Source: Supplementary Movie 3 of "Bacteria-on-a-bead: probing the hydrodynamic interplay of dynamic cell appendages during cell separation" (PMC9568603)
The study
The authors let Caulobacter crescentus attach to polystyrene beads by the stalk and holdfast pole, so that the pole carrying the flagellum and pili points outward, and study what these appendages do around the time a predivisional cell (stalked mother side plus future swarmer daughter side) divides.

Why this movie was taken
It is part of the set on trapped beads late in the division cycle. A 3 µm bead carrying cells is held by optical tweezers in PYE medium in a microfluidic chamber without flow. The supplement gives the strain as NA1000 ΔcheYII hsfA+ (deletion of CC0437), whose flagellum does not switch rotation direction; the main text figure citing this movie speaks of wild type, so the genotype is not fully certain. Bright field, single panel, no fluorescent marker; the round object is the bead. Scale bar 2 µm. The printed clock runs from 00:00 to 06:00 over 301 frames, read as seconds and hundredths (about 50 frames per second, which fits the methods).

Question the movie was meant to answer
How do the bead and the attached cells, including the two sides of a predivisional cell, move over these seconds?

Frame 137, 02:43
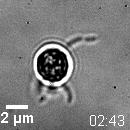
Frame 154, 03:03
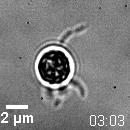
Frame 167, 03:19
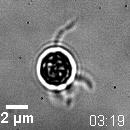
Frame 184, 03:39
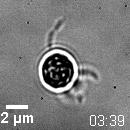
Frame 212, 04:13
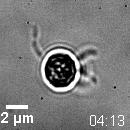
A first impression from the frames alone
The daughter's angle gates bead motion: the assembly turns in steps while the daughter is bent and nearly stalls while it is open. Seen: from about 02:24 the cells and bead marks advance mainly around peak bend and almost stop as the two halves straighten. The bead centre steps back along its circle at the bend and forward at the opening. The pairing repeats over about seven cycles, and both cell groups on the bead share it. Inference: an uninterrupted thrust changes direction and leverage as the daughter swings, so steps arise without motor pauses. Practical consequence: stepwise rotation of a bead or tethered cell late in division could be misread as motor pausing or switching.

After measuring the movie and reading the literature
A bead turns in steps before cells separate
On one trapped bead, just before a dividing bacterium split, smooth turning changed into seven steps, each tied to one slow swing of the loosened daughter cell; whether its flagellum kept turning throughout was not seen.

The cause could not be tested directly: no flagellum is visible, daughter tilt is unmeasured, frame rate is limited, and only one bead shows this stage. What follows concerns that bead.

Early on, bead and cells rotate smoothly at about 1.8-1.9 degrees per frame. From about frame 118 they advance in seven steps of 15-21 degrees; a partial eighth accompanies release, after which net turning ceases. Mother base, the other cells and bead texture agree, so this is motion of the whole assembly. Turning all but stops in six of seven stalls by texture; one only slows.

Each step goes with one swing of the daughter. In seven of seven steps the strongest bend comes zero to three frames after peak speed. The daughter is less bent in six of seven stalls, the exception being unreadable for focus, and has lower contrast in seven of seven. Correlations survive a null that allows for choosing the lag. Yet angle alone explains only 32-43% of speed, and angle with contrast 57-72%. The pairing is real; 'angle gates motion' is too simple.

The trap offers an indirect test of sustained thrust. In seven of seven stalls the bead loses less displacement (6-23%) than over matched frames after release (30-45%). This argues against a complete loss of thrust, but release is one event and the assembly is then lighter. Other measurements count against a constant in-plane push: displacement falls in every stall, and inferred in-plane force is lower than in its step in all seven pairs, most strongly late. Force direction changes as proposed in only two of seven pairs at the shortest relaxation time, six at 6 and 10 frames, and seven at 17. The smooth stage also turned faster with generally lower inferred torque than stalls at 3-10 frames. Thrust tilting out of plane, reaction to the closing stroke, or partial motor slowing must therefore contribute. I favour swinging thrust at about 55%.

The paper says gyration continues more slowly while the daughter rotates. Fig 2d, probably this recording, plots the jagged line without comment in passages read. Its flagellum-less control shows no such turning. Rosette rotation by one motor is known. What remains new is the counted pairing on one bead, and a caution that stalls need not be motor pauses. The 2.6-3.8 Hz rate, against 20-35 Hz on glass, needs a higher frame rate to exclude aliasing.

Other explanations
1. Reaction: the closing stroke turns mother and bead the other way and slow opening cancels the drive. For: speed leads or coincides with maximum bend in 7 of 7; bending rate lifts R2 0.57 to 0.79 for texture. Against: only 0.72 to 0.76 for clump. As main cause about 20%.
2. Motor slows or pauses each cycle. For: in-plane force weaker in 7 of 7 stalls; with a relaxation time of 17 frames two late stalls approach zero (minimum 0.9 and 2.0 px). Against: displacement loss is below release in 7 of 7; strain described as non-switching (genotype uncertain). A pause is not needed but partial slowing is not excluded. About 13%.
3. Aliasing of a 25-50 Hz rotation by 50 fps; paper gives 20-35 Hz. Against: roughly 1 px bead-centre swings near 50 Hz would be heavily damped by the trap (inference); smooth frame-to-frame change. About 8%, untested.
4. Pilus or surface contact, about 3%: no holding of the bead seen.
5. Tracking artefact, about 1%: three angle measures agree, adjacent stages lack it.

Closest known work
Nearest opened: PMC9568603, the source; it reports daughter rotation and slower gyration and plots the steps without comment. Left as new: the counted pairing of steps with daughter swings (7 of 7 on one bead) and the comparison of displacement in stalls and release. PMC7568532 (passages opened): Caulobacter rosettes turned by as few as one motor, with torque balance and persistent rotation; no softened joint or steps locked to a daughter. PMC6581867 (passages opened): predivisional cells on trapped beads, pilus pulls in a flagellum-less strain; unrelated steps. PMC4686982 (title and abstract only): flagellar precession under torque. Eight searches; no returned title or opening described the pairing, which does not show that none exists.

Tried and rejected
First fold-angle template insensitive. Centroid direction disagreed with the visible bend. Automatic angle-peak finding gave only 6 peaks, one spurious at 195 and none near 187 or 202; replaced by a fixed window around every step. The zero-lag angle correlation for texture (0.566) barely passed its 99% limit (0.557); the lag-scanned null is clearer. Phase-randomised nulls do not replace a second bead. Relaxation time estimates disagree (autocorrelation roughly 3-7 frames, post-release fit 17), so results are given across 3-17 frames; longer values partly build bead velocity into the inferred force. Torque-speed correlation 0.43-0.71 at its best lag is therefore not decisive. Stall limits for 146-153 and 176-182 were set by eye around the slow stretch. Movie 2 cell-angle spectrum was too noisy.

